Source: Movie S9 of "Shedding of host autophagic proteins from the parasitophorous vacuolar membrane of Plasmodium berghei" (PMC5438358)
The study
The authors image the malaria parasite P. berghei inside host liver cells, in living mice and in cultured cells, to follow host autophagy proteins at the parasitophorous vacuolar membrane (PVM), which encloses the parasite, and at the tubovesicular network (TVN), an extension of the PVM into the host cytoplasm.

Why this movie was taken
It shows a late liver stage in vivo, for comparison with movies of younger parasites. Intravital microscopy of the exposed liver of an anaesthetised gfp-lc3 transgenic mouse infected with P. berghei EXP1-mCherry; mature schizont, 41 h post-infection. Red: EXP1-mCherry, a PVM-resident parasite protein that also labels the TVN. Green: host GFP-LC3, an autophagy marker. Single merged panel. Stated interval 5 s; clock stated as min:s, running 00:00 to 95:02. With 291 frames, these do not agree (the clock implies about 20 s per frame), so the true timing is unsure. Scale bar 10 µm.

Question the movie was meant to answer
At this late stage, where are EXP1 and host LC3 around the parasite, and how much, if at all, do the labelled structures move or change shape?

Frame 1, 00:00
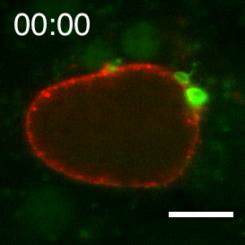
A *Plasmodium berghei* schizont is growing inside a hepatocyte of a living mouse, enclosed by the PVM, its interface with the host. The parasite inserts EXP1 into this membrane and extends it into the cytoplasm as the TVN. From other work, hepatocytes respond by attaching lipidated LC3 directly to the PVM, a response resembling selective autophagy that eliminates some parasites. Survivors largely clear LC3 from the PVM as they mature, and TVN membranes are thought to help by drawing the autophagy proteins away.

This parasite looks like one that has withstood that response: it is about 27 by 19 µm, and EXP1 traces a continuous, smooth, slightly beaded PVM around it. Host LC3 does not coat that membrane. It is concentrated in a few places against it: an intense body about 3 µm across with a dimmer centre, a fainter ring-like neighbour with a thin tail, and a small patch beside an EXP1-rich thickening. The hollow look suggests LC3 on the membrane of vesicles, probably TVN-derived, though host autophagosomes or LC3 aggregates are possible. Little extended TVN is visible in this plane. Faint round areas nearby are probably hepatocyte nuclei containing soluble GFP-LC3.

The movie now tests whether these structures move, reshape or exchange LC3 with the PVM.

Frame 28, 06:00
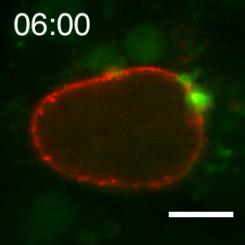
The late schizont holds its host interface nearly still over these six minutes. The EXP1-rich beads on the PVM's narrower end keep their spacing, so those membrane domains are not visibly sliding or budding off, and the vacuole keeps its size and shape. The large LC3 body, its smaller neighbour and the LC3 patch beside the EXP1 thickening all stay at their original sites, so they are probably tethered to the PVM or continuous with it, whereas free autophagosomes would be expected to travel along microtubules.

The LC3 bodies now look dimmer and less hollow, but the same blurring appeared by 00:30 and reversed by 01:00, so it reflects focus shifts in living tissue rather than LC3 loss. EXP1 and LC3 signals overlap between the two bodies, which weakly favours a TVN origin, though blur could mix them. LC3 has not spread along the PVM. Small LC3 structures in the nearby host cytoplasm do change, either moving or passing through the plane.

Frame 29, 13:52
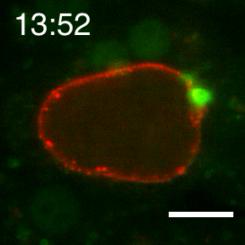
The late schizont still keeps host LC3 confined to one region of its PVM, but nearly eight minutes passed unseen and its profile is now smaller, about 25 by 18 µm against 26 by 18 µm, a loss of roughly 7% of its area. The depth looks similar to 06:00, with the PVM sharp, the small LC3 patch hazy and the nearby nuclei visible, so a slight contraction or rounding is possible; one section cannot exclude a tilt.

The large LC3 body remains on the same shoulder of the vacuole and is again intense, which supports the earlier view that its dimming was not LC3 loss. It looks round and filled, so this frame does not help the vesicle interpretation. Beside it, EXP1 forms a broader, granular wedge, probably clustered TVN vesicles or folded PVM, which fits a TVN-associated structure but does not prove continuity.

Two EXP1 beads on the narrower end lie closer together and a pair sits just inside the PVM. These domains may be slowly remodelling, or a different section may be in view. LC3 has not coated the rest of the PVM.

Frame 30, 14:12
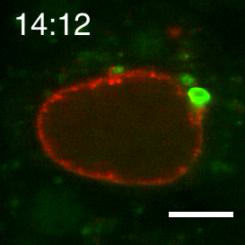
The late schizont's host interface probably did not remodel in this single frame step; the tissue shifted to a different optical section. EXP1 beads change all around the PVM at once, while nearby hepatocyte nuclei blur, which is too coordinated for separate membrane events. This weakens the earlier suggestion that the beads were slowly rearranging, and the LC3 patch that seemed to fade at the EXP1 thickening was not lost, because it is sharp again at that site.

The new section is informative about structure. The large LC3 body again has a bright rim and dimmer centre, supporting LC3 on the surface of a vesicle over a solid aggregate. At the smaller patch, EXP1 forms a short projection from the PVM that hugs one side of the LC3, with two EXP1 beads just inside the PVM. This is probably a stubby TVN extension holding LC3, though a host autophagosome docked there would look similar. The rest of the PVM remains without an LC3 coat.

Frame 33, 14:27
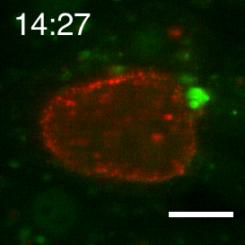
The late schizont is probably not changing its vacuole in these 15 s; instead, the optical section has slid from its middle toward its cap, so the PVM is cut more obliquely. The outline narrows slightly and blurs into a broad, speckled band, while EXP1 spots brighten at fixed positions over the parasite's interior, as expected if the curved membrane is coming into focus. Seen partly face-on, the PVM is a sheet with scattered EXP1-rich patches, probably local folds or clustered membrane. EXP1 vesicles inside the vacuole remain possible, but none is seen travelling inward from the rim.

The large LC3 body stays docked but now shows a distinct rounded lobe, emerging where the EXP1 wedge had been. It was earlier treated as one hollow vesicle; this section suggests a lobed compartment or a tight cluster of LC3-positive vesicles. LC3 still does not coat the exposed PVM.

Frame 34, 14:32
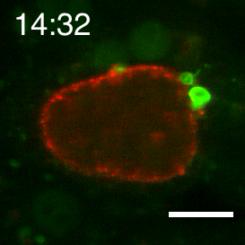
The late schizont's host interface is stable, and most of the PVM is again a thin EXP1 contour. Within one frame the upper contour moves out by about 1 µm and nearby nuclei return, while the lower contour, its corner bead and nearby host puncta hardly change. Breathing probably carried the tissue during the scan, so the upper part was recorded nearer the vacuole's middle and the lower part still nearer its cap. The EXP1 spots over the interior fade without leaving their places, one remaining faintly, which fits patches on the curved PVM, though internal vesicles leaving focus remain possible.

The LC3 compartments seen at the start persist. The smaller one is a clear ring about 2 µm across with a thin tail nearby, suggesting an LC3-bearing vesicle, perhaps with a tubule. The large body again has a dim centre and now tapers toward an EXP1 spot, its lobe no longer separate. The LC3 patch still sits on the EXP1 thickening. This repeated close apposition fits TVN-associated membranes holding LC3, but docked host autophagosomes are not excluded. LC3 still does not coat the rest of the PVM.

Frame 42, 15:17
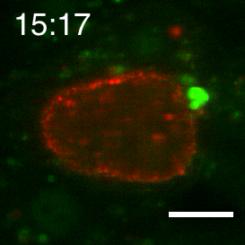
The late schizont keeps the same vacuole and docked LC3 compartments; tissue motion takes the optical section through the vacuole's middle at 14:42, toward its cap, back at 15:07 and to the cap again. At the middle, the interior was free of EXP1 spots. As the outline narrowed and the PVM became speckled, spots returned at their old positions, held still from 14:47 to 15:02, faded in place at 15:07 and returned. This strengthens the case for fixed EXP1-rich patches on the curved PVM over vesicles moving inside the parasite.

The large LC3 body is hollow at the middle level and clearly lobed here, as it was at 14:27. The lost lobe at 14:32 was therefore probably not fusion, and the body is more likely a stable cluster or lobed compartment than one simple vesicle. The ring-like neighbour only blurs.

An EXP1-channel spot about 1.5 µm wide, roughly 7 µm outside the PVM, is present whenever the section nears the cap, as it was from 14:12 to 14:27, and keeps its place. It could be a TVN vesicle or tubule in cross-section, but no connection is visible and autofluorescence is possible. LC3 still does not coat the PVM.

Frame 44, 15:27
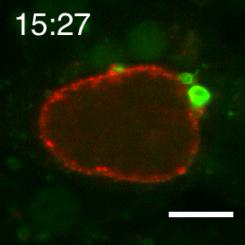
The late schizont's PVM and docked LC3 compartments again come through unchanged as tissue motion carries the optical section from near the vacuole's cap back to its middle. The interior EXP1 spots fade in place over two frames and the PVM sharpens, again favouring fixed patches on curved membrane over trafficking vesicles. The hollow LC3 body and the ring with its thin tail look much as they did at 14:32, so these shapes have persisted for about a minute on the movie's clock.

The intermediate level adds something about the small LC3 patch: it sat just outside the PVM with its own EXP1 signal on one side, whereas here it meets the membrane at an EXP1 projection. That EXP1 is therefore unlikely to be only blur from the PVM, which strengthens the case for a stubby TVN extension bearing LC3, though a docked autophagosome is still possible.

The external EXP1 spot is lost within one frame, so its identity stays open.

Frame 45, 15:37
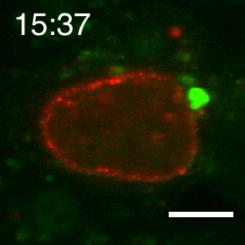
The late schizont keeps its vacuole and docked LC3 compartments, while tissue motion again displaces mainly its upper part. The lower PVM and its EXP1 beads hardly move, yet the upper contour drops by nearly 1 µm and interior EXP1 spots reappear, again fitting fixed patches on the curved membrane. The large LC3 body is notched and lobed on this fourth visit to the level, so a stable cluster or lobed compartment remains likelier than vesicles repeatedly fusing and separating.

The external EXP1-channel spot also returns at its former site, about 7 µm outside the PVM, so it is a persistent structure there, not a vesicle that trafficked away. Faint LC3 puncta, one with some EXP1-channel signal, lie between it and the ring-like compartment. They may be sections of a TVN tubule weaving through the plane, but no continuous link is visible, and separate host vesicles or autofluorescence could look alike.

The small LC3 patch again stands off the PVM with faint EXP1 beside it, supporting a stubby TVN extension. LC3 still does not coat the PVM.

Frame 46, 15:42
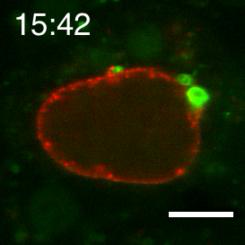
The late schizont's PVM and docked LC3 compartments persist, while tissue motion returns the optical section to the vacuole's middle. The interior EXP1 spots vanish together within one frame and the PVM sharpens into a thin contour, as expected for patches on its curved surface. EXP1 beads on the lower PVM also change this time, so the shift is not confined to the upper part, although the corner bead stays.

The large LC3 body is again a thick rim around a dim centre, and its smaller neighbour is a ring with a thin tail. Below the large body, a granular EXP1 wedge joins the PVM and partly overlaps the LC3 signal, near where the lobe appeared at the other level. LC3 and EXP1 membranes are therefore probably packed together in depth, favouring a TVN-associated cluster over a lone autophagosome, though blur may contribute to the overlap.

The small LC3 patch again meets an EXP1 projection continuous with the PVM. Only diffuse signal remains near the external spot, which is probably out of focus. LC3 still does not coat the PVM.

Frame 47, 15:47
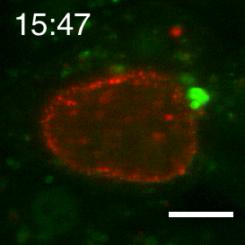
The late schizont's vacuole and LC3 compartments probably did not remodel in this step; tissue motion has taken the optical section back toward the vacuole's cap. The outline shrinks at both ends, the PVM becomes speckled, and EXP1 patches reappear over the interior all at once, too coordinated for separate trafficking events.

The two levels now give a sense of depth. The small LC3 patch and the ring-like compartment both dim to a haze, and the EXP1 projection beside the patch is lost, so these are probably shallow structures lying near the middle level. The large LC3 body stays bright and sharp at both levels, here with a small round lobe about 1 µm across, as on every earlier visit to this level, so it extends through more depth, as a stable cluster or lobed compartment would.

The external EXP1-channel spot returns without detectable LC3. If it is TVN, not all TVN carries LC3, but autofluorescence remains possible.

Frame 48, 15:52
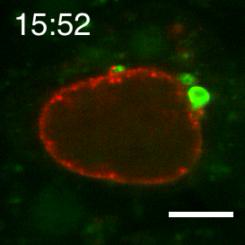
The late schizont keeps the same PVM and docked LC3 compartments, and tissue motion has returned the optical section to the vacuole's middle. The interior EXP1 patches disappear together as the PVM sharpens into a thin, beaded contour, so no membrane traffic needs to be invoked.

The small LC3 patch and the ring-like compartment both sharpen again at their old sites, supporting the view that they are shallow structures near this level and did not lose LC3 at 15:47. EXP1 rises from the PVM along one side of the patch, again favouring a stubby TVN extension over a free autophagosome.

The large LC3 body regains its dim centre and tapers into the EXP1 wedge, which here looks like two short arms, one along the PVM and one outside it. They may be the walls of a small TVN pouch or fold at the base of the LC3 cluster, though separate vesicles could look the same. LC3 still does not coat the remaining PVM.

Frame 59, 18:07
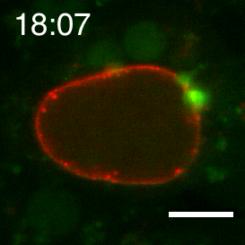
The late schizont's PVM and docked LC3 compartments probably persist unchanged. Tissue motion swung the optical section between deeper and shallower levels, deep at 16:07 and 16:22 and shallower at 16:17 and 17:07, then settled it deeper after 17:12. The PVM is now cut almost edge-on, as a thin, smooth contour about 25 by 18 µm, and two nearby hepatocyte nuclei sharpen. The level earlier notes called the vacuole's middle was therefore probably somewhat above it.

The small LC3 patch has not been shed or degraded: it blurred, was clearer again at 17:57, and is now a haze over the PVM. The large LC3 body likewise still had a dim centre at 17:57, so its present rounded blur is not collapse. EXP1 signal lies between it and the smaller compartment, consistent with a shared TVN-associated site, though blur may mix them.

The EXP1 beads beneath the patch disappear, fitting folds on sloping PVM. Others persist just inside the sharply cut contour, and may be inward folds or luminal vesicles. LC3 still does not coat the rest of the PVM.

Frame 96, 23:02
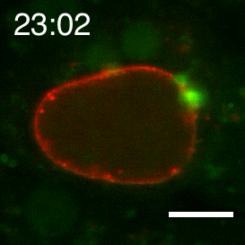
The late schizont's host interface is essentially static over this interval. Although tissue motion brought other levels into focus, the section is again deep, with the PVM cut as a thin, smooth contour and the LC3 compartments blurred.

At about 20:30 the large LC3 body was a thick rim around an off-centre lumen, its neighbour a ring with a thin tail, and the small LC3 patch sat on its EXP1 projection. These shapes match those near 14:30, confirming that the blur at 18:07 was defocus, with no visible collapse or LC3 loss. The ring briefly showed a faint LC3 spot inside, possibly luminal membrane or a fold.

The EXP1 between the two compartments recurs at deep levels, but it lies along the PVM's own contour. It may simply be PVM running beneath them, so the 18:07 note overstated it as support for a TVN link.

The paired EXP1 beads at the narrower end keep their spacing, suggesting stable membrane domains. Still no LC3 coat spreads along the PVM.

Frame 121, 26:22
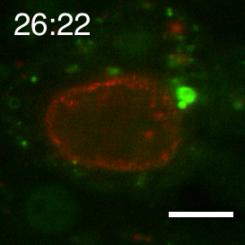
The late schizont keeps its PVM and docked LC3 compartments while the section swings through middle and deep levels until 26:17, its deep outline steady at about 24.5 by 17.5 µm. At 26:22 it looks different all at once: the outline is only about 20 by 14 µm, smaller than any earlier view near the cap, EXP1 on the PVM is dimmer, and a new set of host LC3 puncta surrounds it. Oblique sectioning explains the speckled membrane but not all of this. So coordinated a change in a stamped 5 s suggests an unmarked break in the recording, so no rate of shrinkage can be drawn from it.

The large LC3 body was hollow at 24:02 and is lobed again here, so a stable vesicle cluster or lobed compartment remains likelier than repeated fusion. It projects into the host cytoplasm as the PVM curves away beneath it. The faint spot inside the ring-like neighbour recurred before the step, suggesting real internal membrane.

The external EXP1-channel spot also returns, with LC3 puncta and a mixed EXP1–LC3 patch strung between it and the docked cluster. This modestly favours a TVN strand, though no continuous link is visible. A small LC3 ring lacking EXP1 beyond the narrower end is probably a host vesicle. LC3 still does not coat the PVM.

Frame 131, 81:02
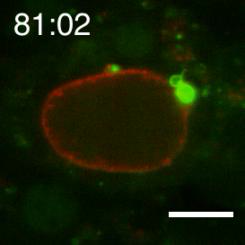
The late schizont is now clearly smaller than at 26:17: deep sections give about 22 by 15.5 µm at 80:22 against 24.5 by 17.5 µm, roughly a fifth less area. The two frames stamped 26:22 and 26:27 match 80:27–80:47 in outline, EXP1 brightness and even host LC3 puncta, so they were probably recorded with this later series. The interval from 26:17 to about 80 minutes is then unseen, and the matching puncta do not show an hour of stability.

The LC3 sites also lie closer together. The small patch is about 11.8 µm from the large body instead of 12.9, and the ring about 2.6 µm instead of 3.1, while the external EXP1 spot keeps its 10.7 µm from the body. A uniform change of scale is therefore unlikely. The vacuole may have contracted, perhaps under stress from imaging or surgery, or rounded up in depth as the tissue relaxed. Growth, expected of a developing schizont, is not seen.

The same compartments persist through this change: the ring keeps its tail and the patch stays beside its EXP1 projection, so they are probably attached to the PVM. LC3 still does not coat the rest of it.

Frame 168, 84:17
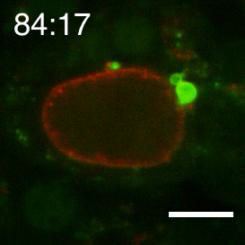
The late schizont's vacuole and docked LC3 compartments again hold their sites for about three minutes, while tissue motion sweeps the optical section toward the cap, down to a deep level and partly back.

The small LC3 patch seemed nearly lost at 83:47, but its LC3 and adjoining EXP1 blurred together as the PVM sharpened, and both are back at 84:17. That argues against LC3 turnover there. Near the cap, at 82:12, the patch stayed put while the PVM contour receded beneath it, so it projects into the host cytoplasm, as expected of a stubby TVN extension; a docked autophagosome remains possible.

The large LC3 body was lobed near the cap and is rounder here, with granular EXP1 at its base, and its neighbour is still a ring. The external EXP1 spot also returned only near the cap, so it looks fixed rather than trafficking. LC3 still does not coat the PVM.

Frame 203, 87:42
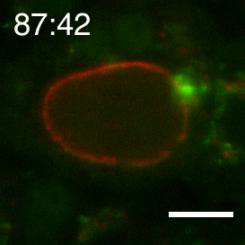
The late schizont shows no clear remodelling of its vacuole. Tissue motion takes the section toward the cap by 85:32, deep at 86:02, back to the middle level at 86:12 and 86:37, deep again at 86:42, and after another middle view at 87:22 to a deep level here.

Near the cap, the large LC3 body shows a dim lumen and its small basal lobe together. Earlier notes mostly saw these at separate levels, so this supports a hollow vesicle with a smaller attached one over a solid aggregate, though one lobed compartment remains possible.

The small LC3 patch and its EXP1 projection blurred and sharpened with each swing, and were last sharp at 87:22. Their fading now parallels the docked LC3 bodies' blurring and the PVM's sharpening, so it is probably defocus, not LC3 loss. Gaps in the lower PVM are probably scan-time motion rather than rupture.

The deep level reveals LC3 puncta and strands several micrometres beyond the broad end, some with EXP1-channel signal. They could be deeper TVN, but host vesicles or autofluorescent lysosomes along a hepatocyte border are equally plausible, and none visibly connects to the PVM.

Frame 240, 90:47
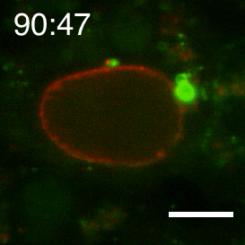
The late schizont's docked LC3 compartments are slowly rearranging. Since 87:47 the ring-like compartment has swung about 20° around the large LC3 body, from its PVM-facing side toward its outer side, its centre moving from about 2.5 to 2.1 µm from the body's. The shift is gradual and appears at several depths, so defocus alone explains it poorly, though rotation of the pair in depth could contribute. The ring still abuts the body without visible fusion and now stands farther from the PVM, so it is tethered more to the body than to a fixed point on the membrane.

The vacuole itself keeps its outline, about 22 by 15 µm. The section was mostly deep until 89:02, near the cap around 89:22–89:37, deep again by 90:12 and is slightly shallower here.

The small LC3 patch and its EXP1 spot, almost invisible at 87:42, are both back at their old site, confirming that they had defocused rather than been degraded. They sit just outside the PVM side by side, with limited overlap. The patch could be a TVN extension with LC3 on one portion, but equally an LC3-positive host vesicle docked to EXP1-rich membrane. LC3 still does not coat the remaining PVM.

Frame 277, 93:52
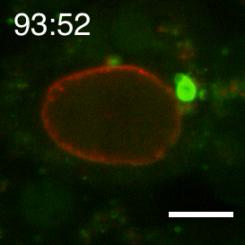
The late schizont shows an EXP1 structure inside its own body that shifts inward. An elongated spot 1.5–2 µm long appears at 91:52 about 4 µm from the narrower end's contour and moves steadily deeper toward the parasite's centre, about 2.5 µm in 25 s, then creeps nearly another micrometre by 93:02, when it lies about 6 µm from the nearest PVM. The outline and depth hardly change meanwhile, so patches on the sloping PVM explain it poorly. It could be a moving vesicle in the parasite's secretory pathway or a luminal vesicle, but a slanted membrane fold cut at slowly changing depth would also seem to move. By 93:07 only faint signal remains nearby.

At the narrower end, EXP1 beads now form a small loop just inside the PVM, probably an inward fold or luminal vesicle brought into focus.

The LC3 structures persist. The small patch blurs and sharpens repeatedly, clear at 92:37, 93:07 and 93:42. The ring-like neighbour stayed clear at deep levels and now looks like a lobe of the hollow body, which resembles fusion but matches earlier focus shifts. LC3 still does not coat the remaining PVM.

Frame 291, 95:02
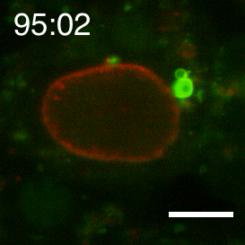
The late schizont ends the movie with its PVM reshaped beside the docked LC3 compartments. In deep views at 93:57, 94:12, 94:17 and 94:37 the shoulder is drawn in by about 1 µm and EXP1 comes to a tip against the large LC3 body, where the same shoulder was nearly straight or bulged outward at 91:32 and 92:57. Here it is flattened. The body may be tethered there while the vacuole recedes, or membrane may be folding locally; scan-time motion or tilt could exaggerate it. The profile is also slightly smaller, about 20.5 by 15 µm.

The ring-like neighbour is again a separate ring nearly 2 µm across, with an empty centre and a short tail, touching the large hollow body. The previous note's fusion-like appearance was therefore only a matter of focus. A small LC3 spot just beneath the body at 94:07 and 94:27 is probably its basal lobe.

The small patch vanished at 94:17, was sharp at 94:27, faded at 94:37 and returned, too reversible for LC3 turnover. Its EXP1 stayed visible at 94:37, so the two occupy partly different depths; TVN or docked host vesicle stays unresolved.

Overall, EXP1 outlines the PVM while LC3 stays in a few persistent sites that rearrange only slowly, over roughly 24 minutes of sampled frames.

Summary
A late *P. berghei* schizont lies in a hepatocyte, enclosed by a continuous, EXP1-rich PVM. In other work, hepatocytes attach LC3 to the PVM, and surviving parasites move it into the TVN, where it is trapped, and shed it (PMC5995216). Consistent with earlier clearance, which was not seen here, most of this PVM lacks an LC3 coat from 00:00 to 95:02. LC3 stays in a hollow or lobed body, a ring-like neighbour with a tail, and a small patch beside EXP1-rich membrane. These are probably tethered LC3-bearing vesicles, TVN-derived or host autophagosomes.

Tissue motion repeatedly shifted the section, so EXP1 spots, LC3 lobes and the patch came and went without turnover.

The slower change is in size. The outline is 26 by 18.5 µm at first, about 25 by 18 µm from 13:52 to 26:17, 22 by 15.5 µm after 80 minutes and 20.5 by 15 µm at 95:02. The two largest steps fall at breaks in the recording. The frames stamped 26:22 and 26:27 match those near 80:30, so the interval from 26:17 to about 80 minutes is probably unseen.

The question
Location is clear: EXP1 outlines the PVM, with beads and a short projection, while LC3 is confined to a few docked compartments, partly overlapping or flanked by EXP1 (00:00, 14:32, 81:02, 95:02). Little extended TVN is visible. A 30 h parasite in cultured cells from the same study (Movie S6) instead carries a branched network that changes shape within minutes, so this TVN looks stunted and comparatively still, as the authors' legend also states.

Movement is small but not absent. The same compartments persist without visible fusion or spread of LC3. Patch-to-body spacing falls from about 13.6 to 13.0 and then 12 µm, and ring-to-body from about 3.6 to 2.1 µm. The ring swings about 20° around the body between 87:47 and 90:47. The PVM shoulder beside the body is drawn in by about 1 µm in deep views after 93:57. An EXP1 spot inside the parasite shifts inward about 2.5 µm in 25 s from 91:52. Single sections leave depth uncertain, and the TVN identity of the LC3 compartments remains unproven.

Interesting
1. The profile loses roughly 30% of its area between the first frames and 81:02 and more by the end, whereas two nearby nuclei stay about 30 µm apart and the external EXP1 spot stays about 10.5 µm from the LC3 body. A uniform change of scale is therefore unlikely. The vacuole may have contracted, perhaps from stress, or rounded up in depth as the tissue relaxed; tilt is an alternative. Confidence is moderate that the profile shrank, low on cause. Fast, motion-corrected z-stacks would give volume; viability dyes and lower laser exposure would test stress.

2. The LC3 ring and hollow body persist and draw together, touching but apparently unfused at 95:02. They may be trapped TVN-derived vesicles or stalled autophagosomes. Confidence is high that they persist, low on origin. In other work LC3 attachment to the PVM needs ATG5 but not FIP200, which canonical autophagy needs (PMC5995216), so FIP200-deficient hosts would keep the first and lose the second. Correlative electron microscopy and FRAP would help.

3. An EXP1-channel spot about 7 µm outside the PVM lacks detectable LC3 (15:47) and recurs near the cap. If it is TVN, LC3 recruitment is selective between TVN regions. Confidence is low, because autofluorescence is possible. Spectral imaging, a second TVN marker and volumetric reconstruction could test it.

